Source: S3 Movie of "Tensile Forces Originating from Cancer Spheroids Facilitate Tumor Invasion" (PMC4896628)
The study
The authors embed multicellular spheroids of CT26 mouse colon carcinoma cells, which stably express cytoplasmic GFP, in a collagen type I gel attached to the bottom of a glass dish. They film the spheroids live at 37°C to study the mechanical interaction between the tumour cells and the surrounding matrix.

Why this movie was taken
It belongs to a check of the method used to measure displacement of the collagen. That method tracks natural optical irregularities of the gel in bright field; fluorescent beads embedded in the gel give an independent readout. Left panel: bright field, spheroid and gel. Right panel: red fluorescent beads (4 µm), shown white on black, as a projection of a 40 µm z-stack. The GFP signal is not shown. No drug or cut is mentioned for this movie. The printed clock runs from 0 to 72 hours over 25 frames, which fits one frame every 3 h. A scale bar is drawn in the left panel at 0 hours, but its length is not given.

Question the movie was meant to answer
Does the gel around the spheroid move over time, where and in which direction, and do bright field and beads show the same movement?

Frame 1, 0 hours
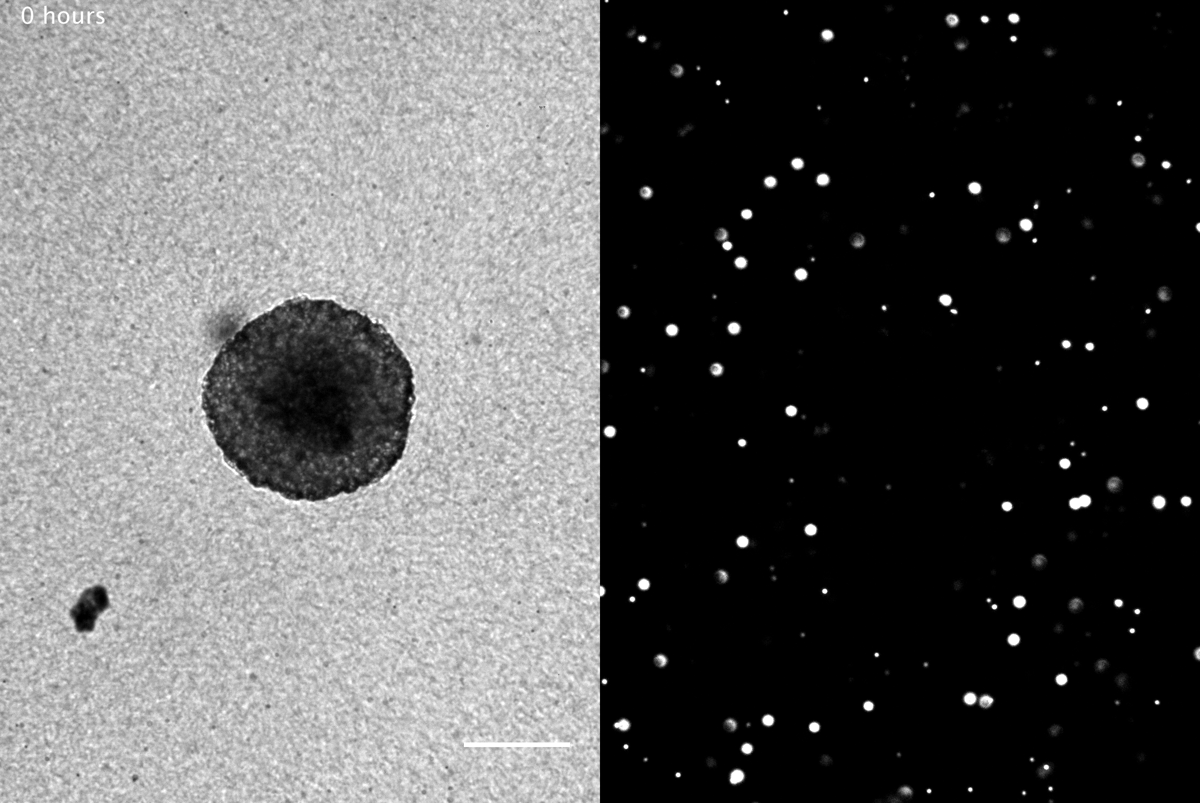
The CT26 carcinoma cells sit together as a compact, nearly round spheroid inside a collagen I gel, and at this moment they have not visibly invaded it. The margin is sharp and only finely scalloped by individual surface cells, with no strands or single cells crossing into the matrix. The darker centre fits the longer light path through the thickest part; dead cells could contribute, but bright field cannot show that. A small separate clump, probably also cells, lies some distance away.

The collagen is a network of fibrils that cells can grip through integrins. In other systems, actomyosin contraction pulls such fibrils toward the cells, while proliferation pushes the surrounding gel outward; proteases and migration can loosen or remodel it. The net movement of the matrix therefore reports which influence dominates at each stage.

The gel texture looks even around the spheroid, with no obvious radial alignment, though bright field at this scale would miss fine fibres. The embedded beads are scattered through the gel and sparse where the spheroid occupies the space, so they can serve as independent markers of the matrix. This frame is the reference position: it cannot reveal displacement or exclude stress already present.

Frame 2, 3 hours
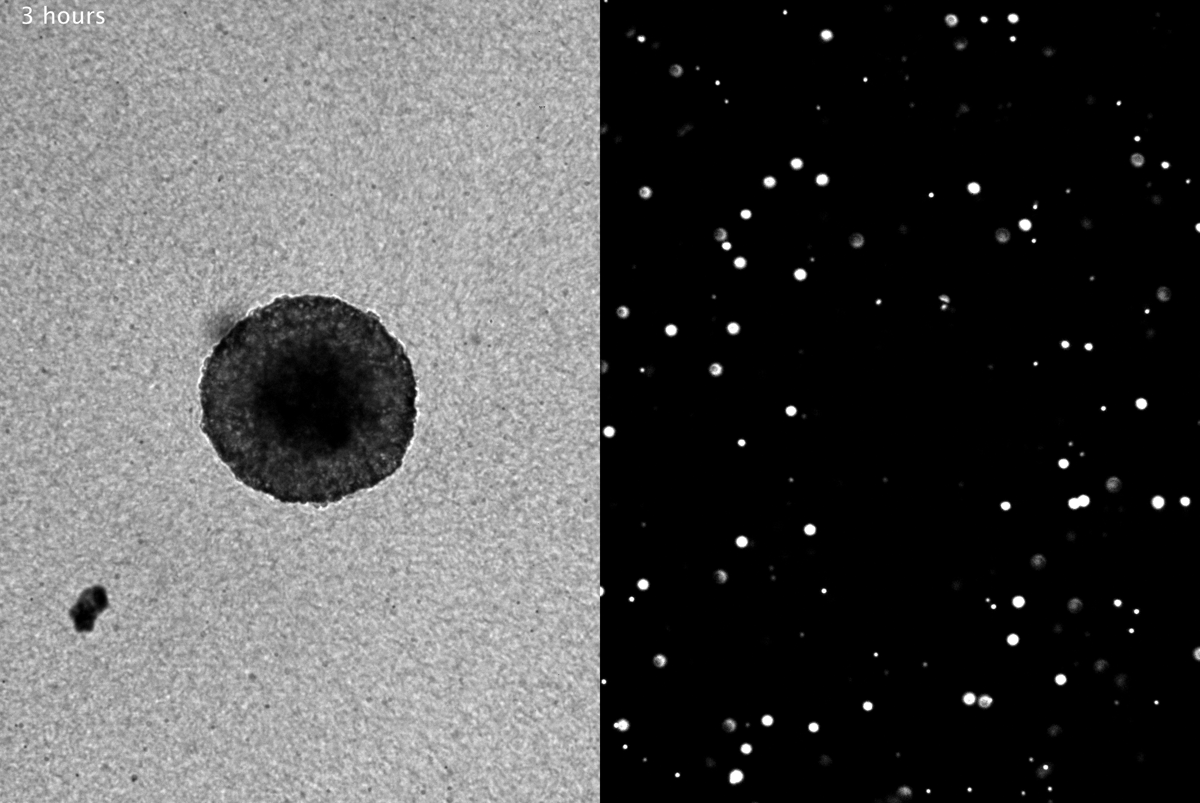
The spheroid swells slightly while the collagen beyond it stays almost still. Its margin advances on all sides, widening the cell mass by a few percent, and it remains compact with no strands or single cells entering the gel. Division probably contributes, but cell spreading, swelling or rearrangement would look similar over 3 hours, and a small focus change could account for part of it. The more uniformly dark centre fits thicker or denser packing and does not by itself show cell death.

Most beads shift together by a barely detectable amount, with no inward or outward pattern; this looks like drift, and the gel texture likewise shows no clear radial motion. The exceptions lie at the upper margin: one small bead is displaced outward, and a bright one nearby dims sharply, probably having moved in depth. Surface cells are likely pushing or handling these beads locally, so they do not yet report movement of the wider matrix. Neither sustained traction nor far-reaching pushing is evident.

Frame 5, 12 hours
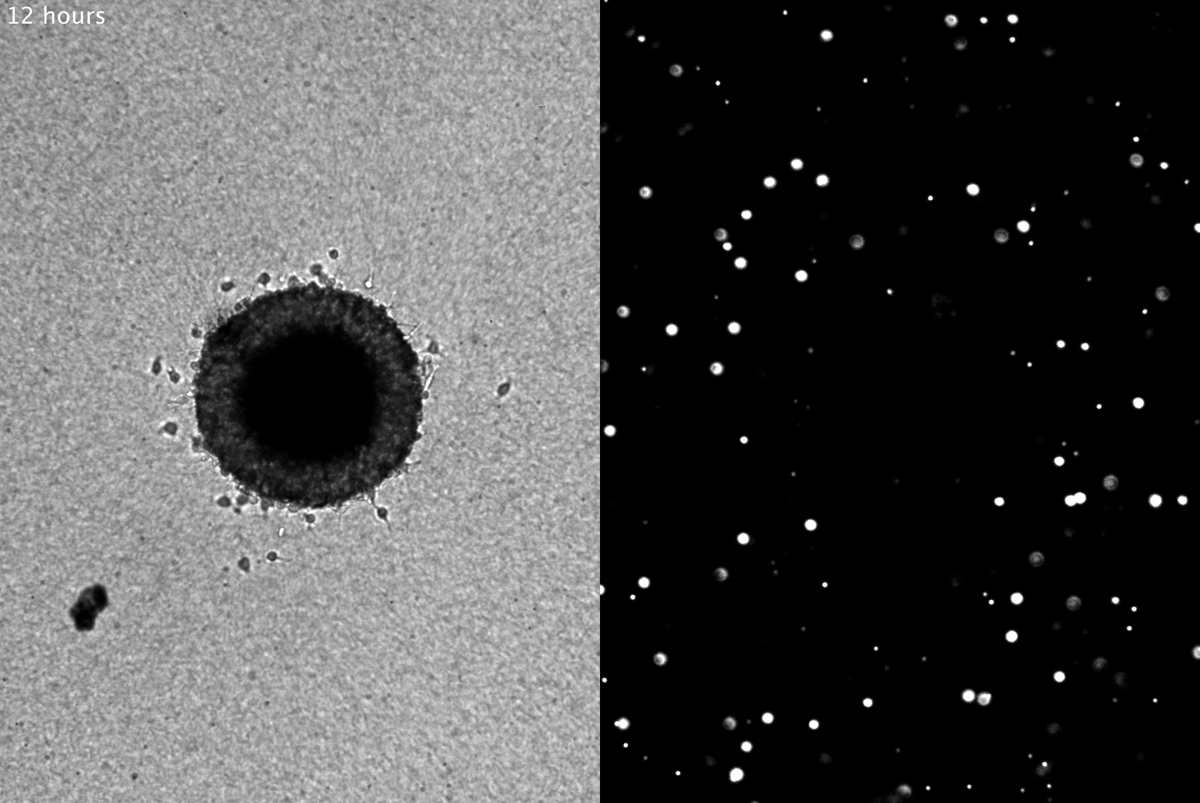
The spheroid now pulls on the collagen while its surface cells begin to invade. Beads around the margin shift toward it: those just outside by about a fifth of a large bead's width, a few below and to the right by up to half, and distant ones by about a tenth. A slight shared drift exaggerates the movement below and nearly hides it above, but once it is allowed for, beads converge from all sides and move less with distance. The natural texture of the gel moves the same way by the same amount. The pull builds progressively while the cell mass itself widens by another 6–7%, so traction outweighs outward pushing in the nearby gel. Probably, actomyosin contraction of thin protrusions anchored through integrins hauls the fibrils in.

One cell has left the spheroid by 6 hours and several by 9. By 12 hours many round or spindle-shaped cells surround it, and one travels well ahead on its own. They leave singly, suggesting weakened cell–cell adhesion. Beads touching the surface move erratically or disappear, so they report local handling.

The core darkens and enlarges; thicker packing or dying cells could explain it.

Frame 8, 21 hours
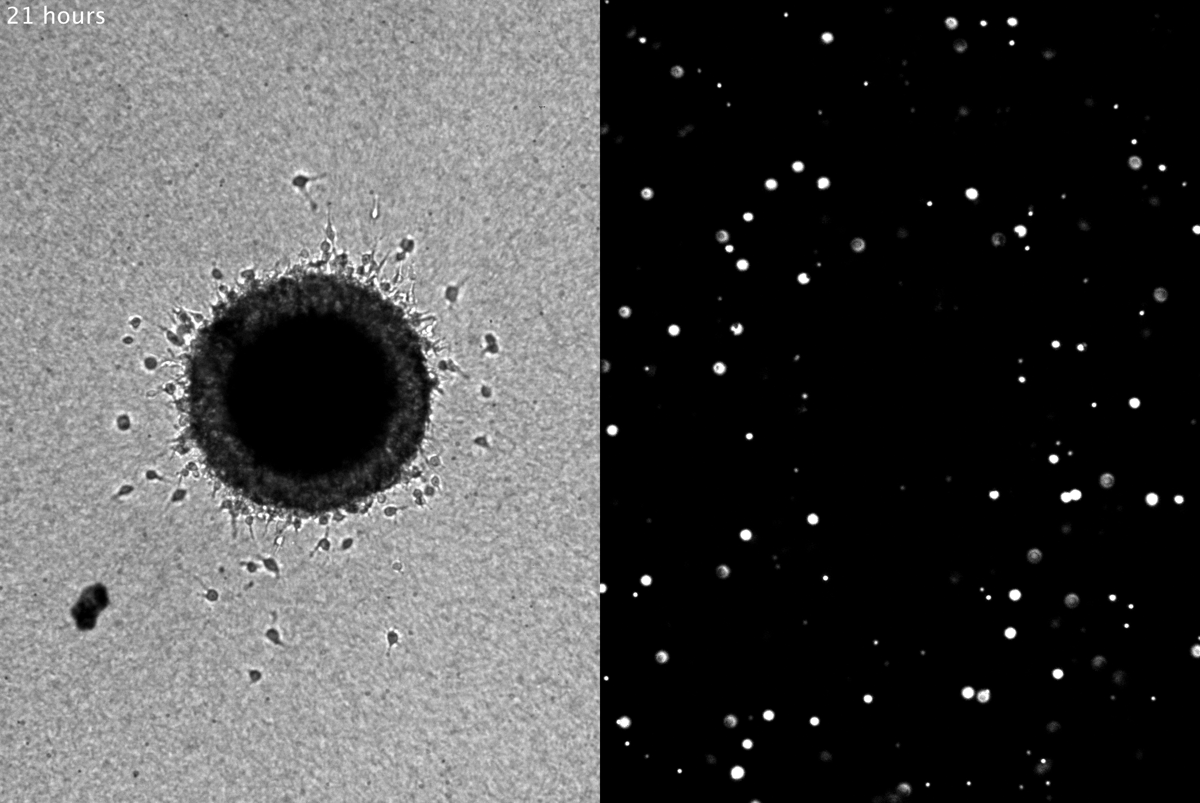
The spheroid keeps pulling in collagen as more surface cells invade, and its traction is now plain on every side and out to the field edges. Nearby beads move by about a quarter of a large bead's width since 12 hours, a few by half, and those near the field edges by about a fifth in the same sense, so the displacement decays with distance. The movement speeds up steadily without recoil, and the gel texture follows it. Probably, invading cells anchor thin protrusions to fibrils and contract, so the force carrying each cell outward drags matrix inward.

By 21 hours outward-pointing protrusions and emerging cells crowd the rim. Detached cells still travel singly, the furthest more than half a spheroid diameter away. The early leader does not keep its lead; it probably turned back or left focus.

The cell mass still widens by several percent against the inward-moving gel, so growth, spreading or flattening must offset any compaction. The dark core expands faster, with its cause still unresolved. The separate clump sheds no cells and may not be viable.

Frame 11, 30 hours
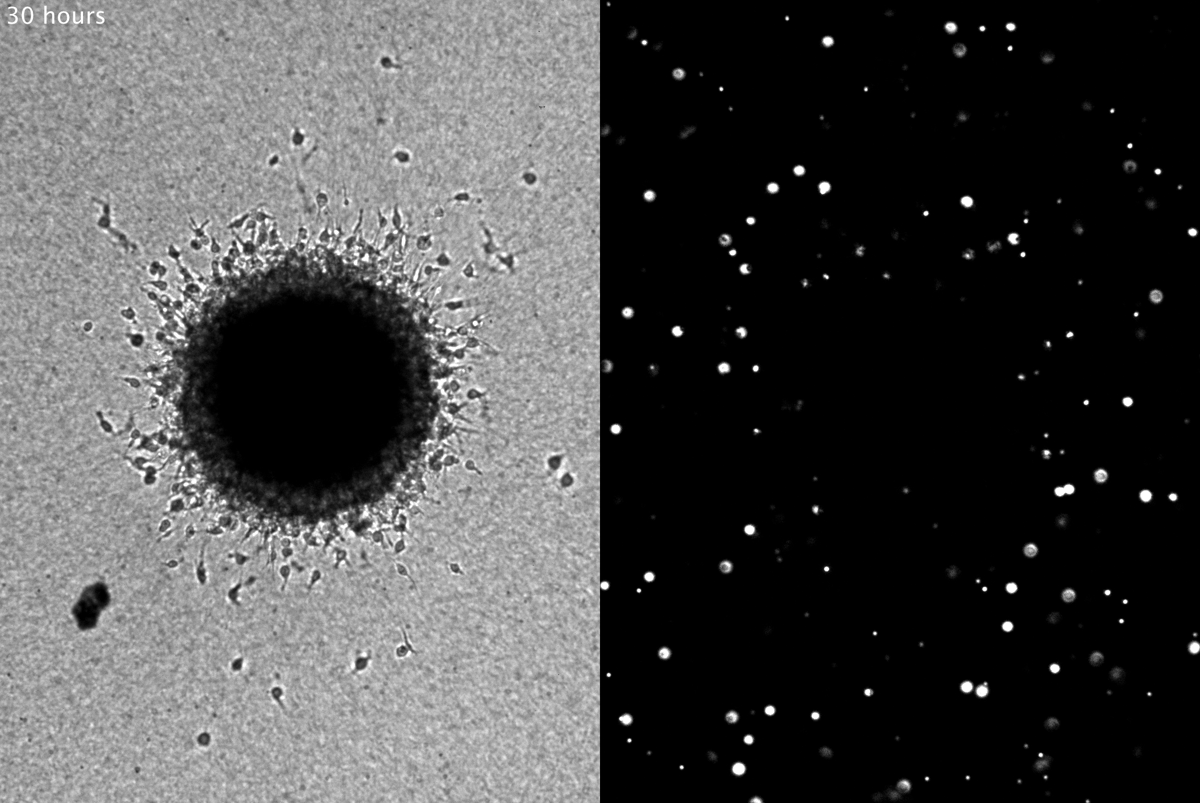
The spheroid shifts from shedding scattered cells to dispersing its whole surface, while its pull on the collagen nearly doubles. By 30 hours a nearly continuous crown of radially elongated cells surrounds the mass. The once-sharp margin has loosened, as if outer cells are giving up contact with neighbours for grip on the matrix; division may replenish them. The leaders still migrate singly or in pairs, the furthest now nearly a spheroid diameter beyond the margin. Some pairs might be recent daughters, but no division is resolved.

Beads on all sides move inward, by roughly half to three-quarters of a large bead's width near the cells and about a third far away, with no recoil. They gain speed through the interval, as expected if each newly protruding cell adds its own traction. Beads on the right and below travel somewhat further than those on the left and above, so traction may be uneven or a small drift is superimposed. Several beads at the invasion front dim or are displaced, probably shifted in depth or covered by cells.

The dark core keeps widening, consistent with thickening or cell death. Outward cell movement and inward matrix movement thus proceed together.

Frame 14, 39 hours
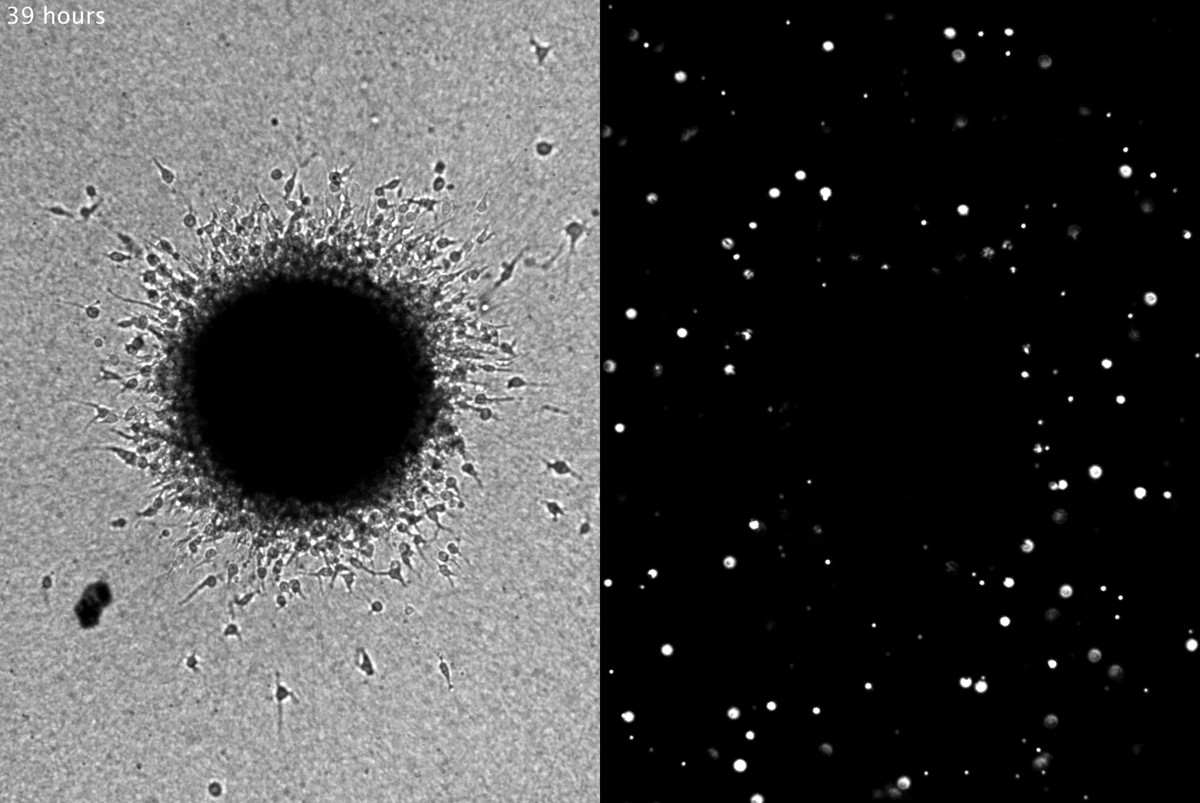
The carcinoma cells turn their thin crown into a deep invasive zone while traction on the collagen reaches its fastest, near 30–33 hours, and then begins to ease. By 39 hours radial, spindle-shaped cells pack several deep around the mass, many with long outward protrusions. Single leaders keep ahead and some have left the field, while others branch, perhaps probing for a new grip. Dispersal from the surface outpaces any visible depletion of the mass, so division may replenish it, though none is resolved.

Outside the crown, beads on every side move inward again, by roughly a third to two-thirds of a large bead's width, without recoil, and the gel texture moves with them. The separate, inert-looking clump also drifts toward the spheroid, but only about half as far as nearby beads; it may lie deeper, closer to the anchoring glass. At the base of the crown, by contrast, two small beads travel outward by about one and a half bead widths, so cells there probably push or carry them against the general pull. Faint radial streaks beyond the upper-right front could be collagen drawn into line or fine protrusions. Some beads at the front dim or break up, probably behind cells, and others brighten, suggesting movement in depth.

The dark core widens by roughly a seventh, its cause still unresolved.

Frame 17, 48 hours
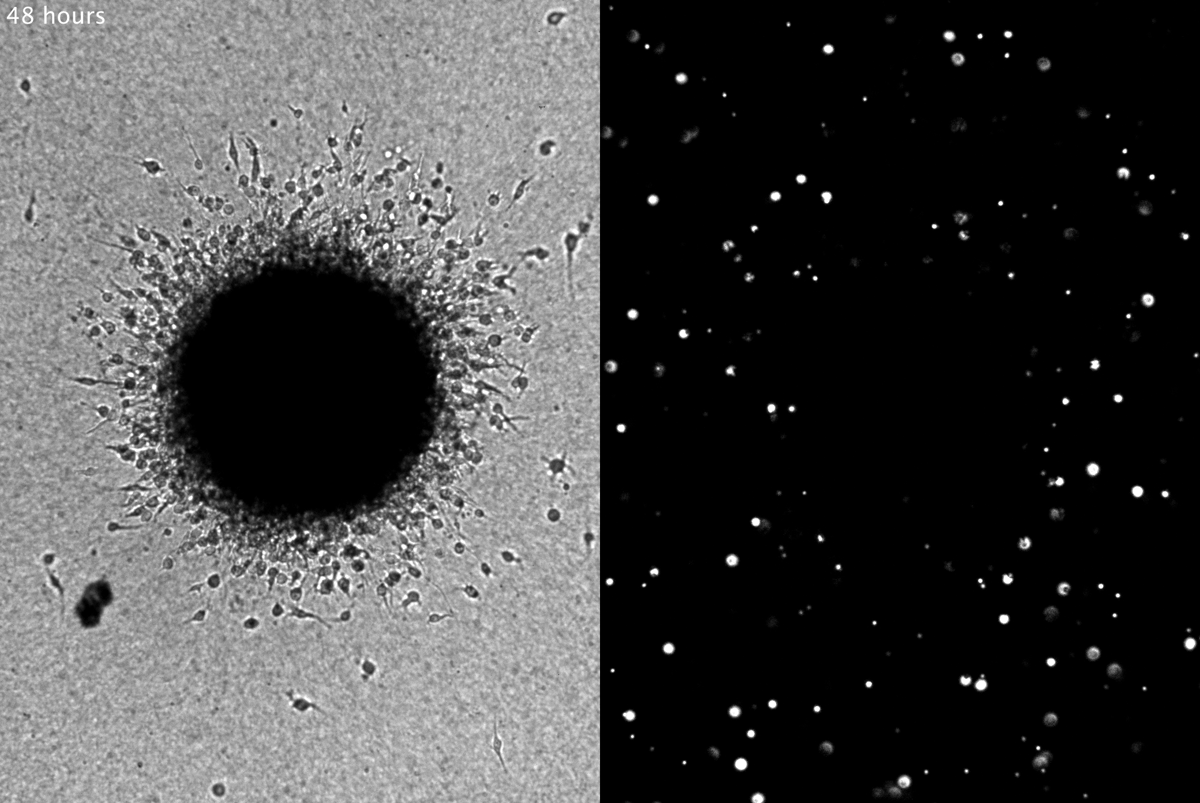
The carcinoma cells spread their invasive zone further while the collagen creeps inward less than half as fast as before. The front advances most visibly above the mass, and many cells in the crown are now round rather than spindle-shaped, among others still stretched radially. Rounding could mean division, a pause between protrusive cycles or a less adhesive mode of migration; bright field cannot separate these. Ahead of the crown, one cell below the mass travels well outward while a near neighbour hardly moves, so leaders differ in motility.

Most outer beads on every side shift inward by about a tenth to a third of a bead's width, nearly all of it before 45 hours, and the inert clump again creeps the same way. Nothing recoils out there, so tension probably persists or the fibrils have been permanently rearranged. Within the crown the movement is mixed: one bead at the right-hand front jumps about a bead's width inward, suggesting strong local pulling, while several deeper ones move outward, some by about a bead's width, as if swept along by dispersing cells or pushed by the widening mass. Others at the front dim or brighten as they change depth or cell cover.

The dark core widens by roughly a tenth, so the mass shows no net compaction.

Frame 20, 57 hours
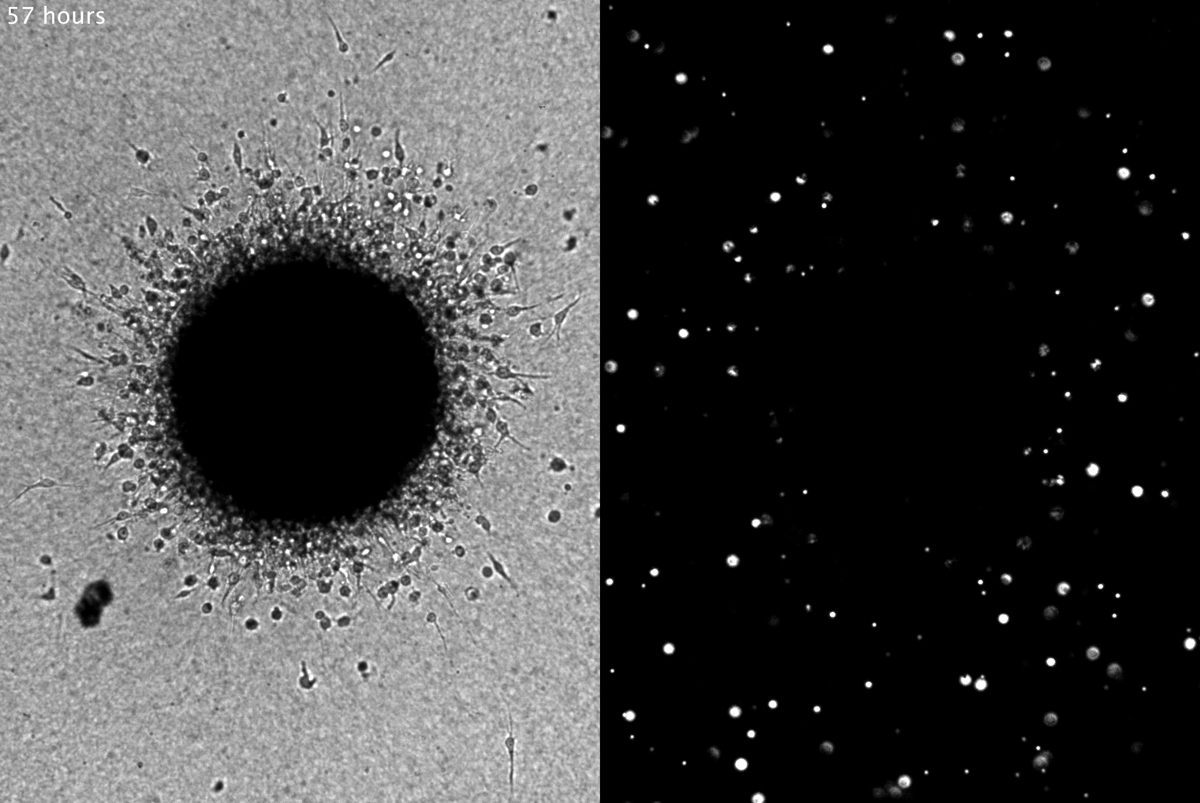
The collagen beyond the invasive zone stops moving inward, while the carcinoma cells keep dispersing. Over the whole interval most distant beads hold position to within about a tenth of a bead's width, and the inert clump is equally still, so both readouts report a stall. In the last three hours beads and gel texture even shift outward on all sides, by only about a fiftieth of a bead's width but almost everywhere at once. Traction balanced by tensed collagen, or displacement that has become permanent, would explain the stall; the first outward step suggests that traction may also be weakening or that the growing mass is starting to push.

Inside the crown, more beads move outward. One below the mass travels several bead widths, mostly after 51 hours, and others above it also go outward, while a few move inward. Cells probably push or carry them through loosened matrix. Other beads at the front dim, probably covered or shifted in depth.

Two spindle-shaped leaders above the mass advance far beyond the crown, whereas the leader below branches and then turns back, so migration is not steadily outward. More bright, rounded bodies appear in the crown, which could be dividing or dying cells. The dark core widens by only about 5%.

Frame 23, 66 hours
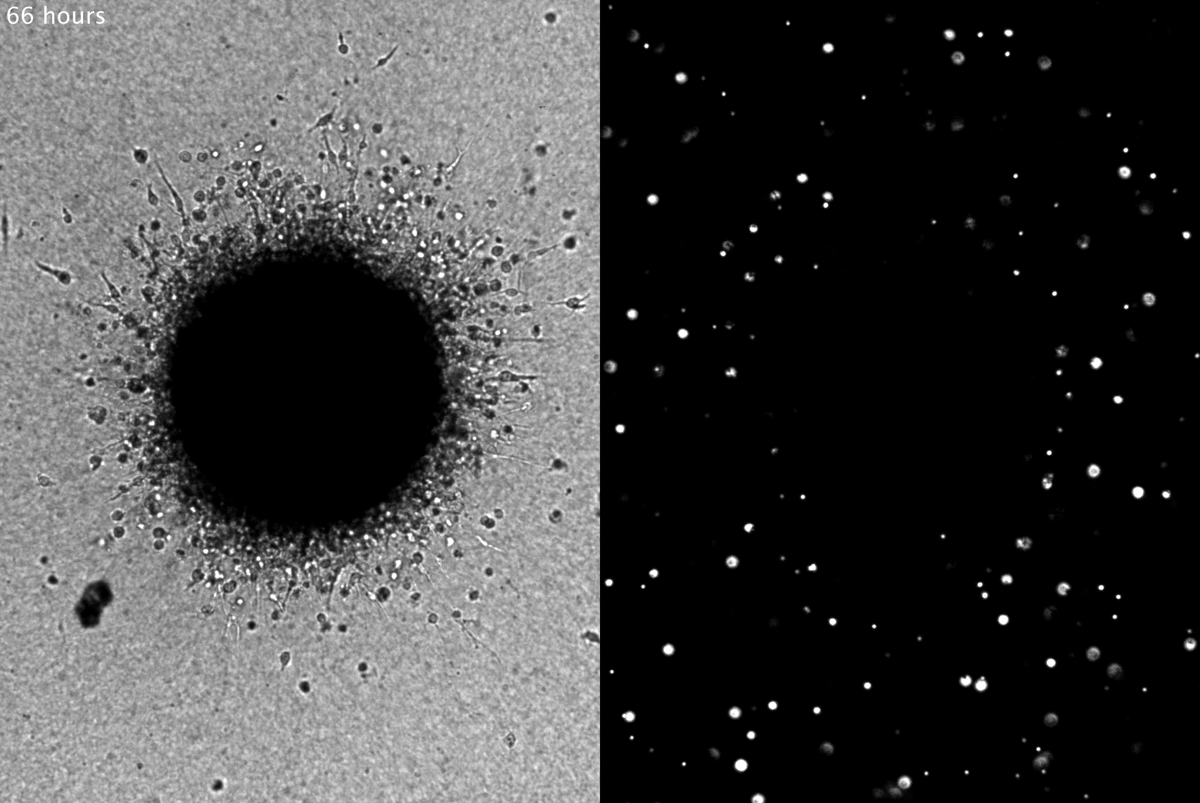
The collagen's inward creep has ended and has turned into a slow outward return. Distant beads on every side move outward together by about 7% of a bead's width, at a steady pace, and the gel texture moves with them, so the shift is real although too small to notice by eye. It is no larger far from the spheroid than close to it, which argues against a simple change in magnification. Cells relaxing their traction, so that tensed collagen springs back a little, would produce it; outward pressure from the still-growing mass could too. In other spheroids, outward movement of the matrix on all sides has been read as falling contractility (PMC7192581).

Inside the crown, bead movement is mixed but mostly outward: one on the right by more than a bead's width, one at the lower left by most of one, and probably one beneath the mass by two or more, while a few move inward. Cells are likely pushing, pulling or carrying them through locally loosened matrix, so they no longer follow the wider gel.

Far leaders are less active. The two above the mass barely advance and one retracts its long protrusion, while the one far below stays elongated until 63 hours, then rounds up; division, detachment or death could explain this. Others, including one at the right-hand front, still move outward. Bright, rounded bodies remain abundant in the crown, and the dark core widens by only about 4%.

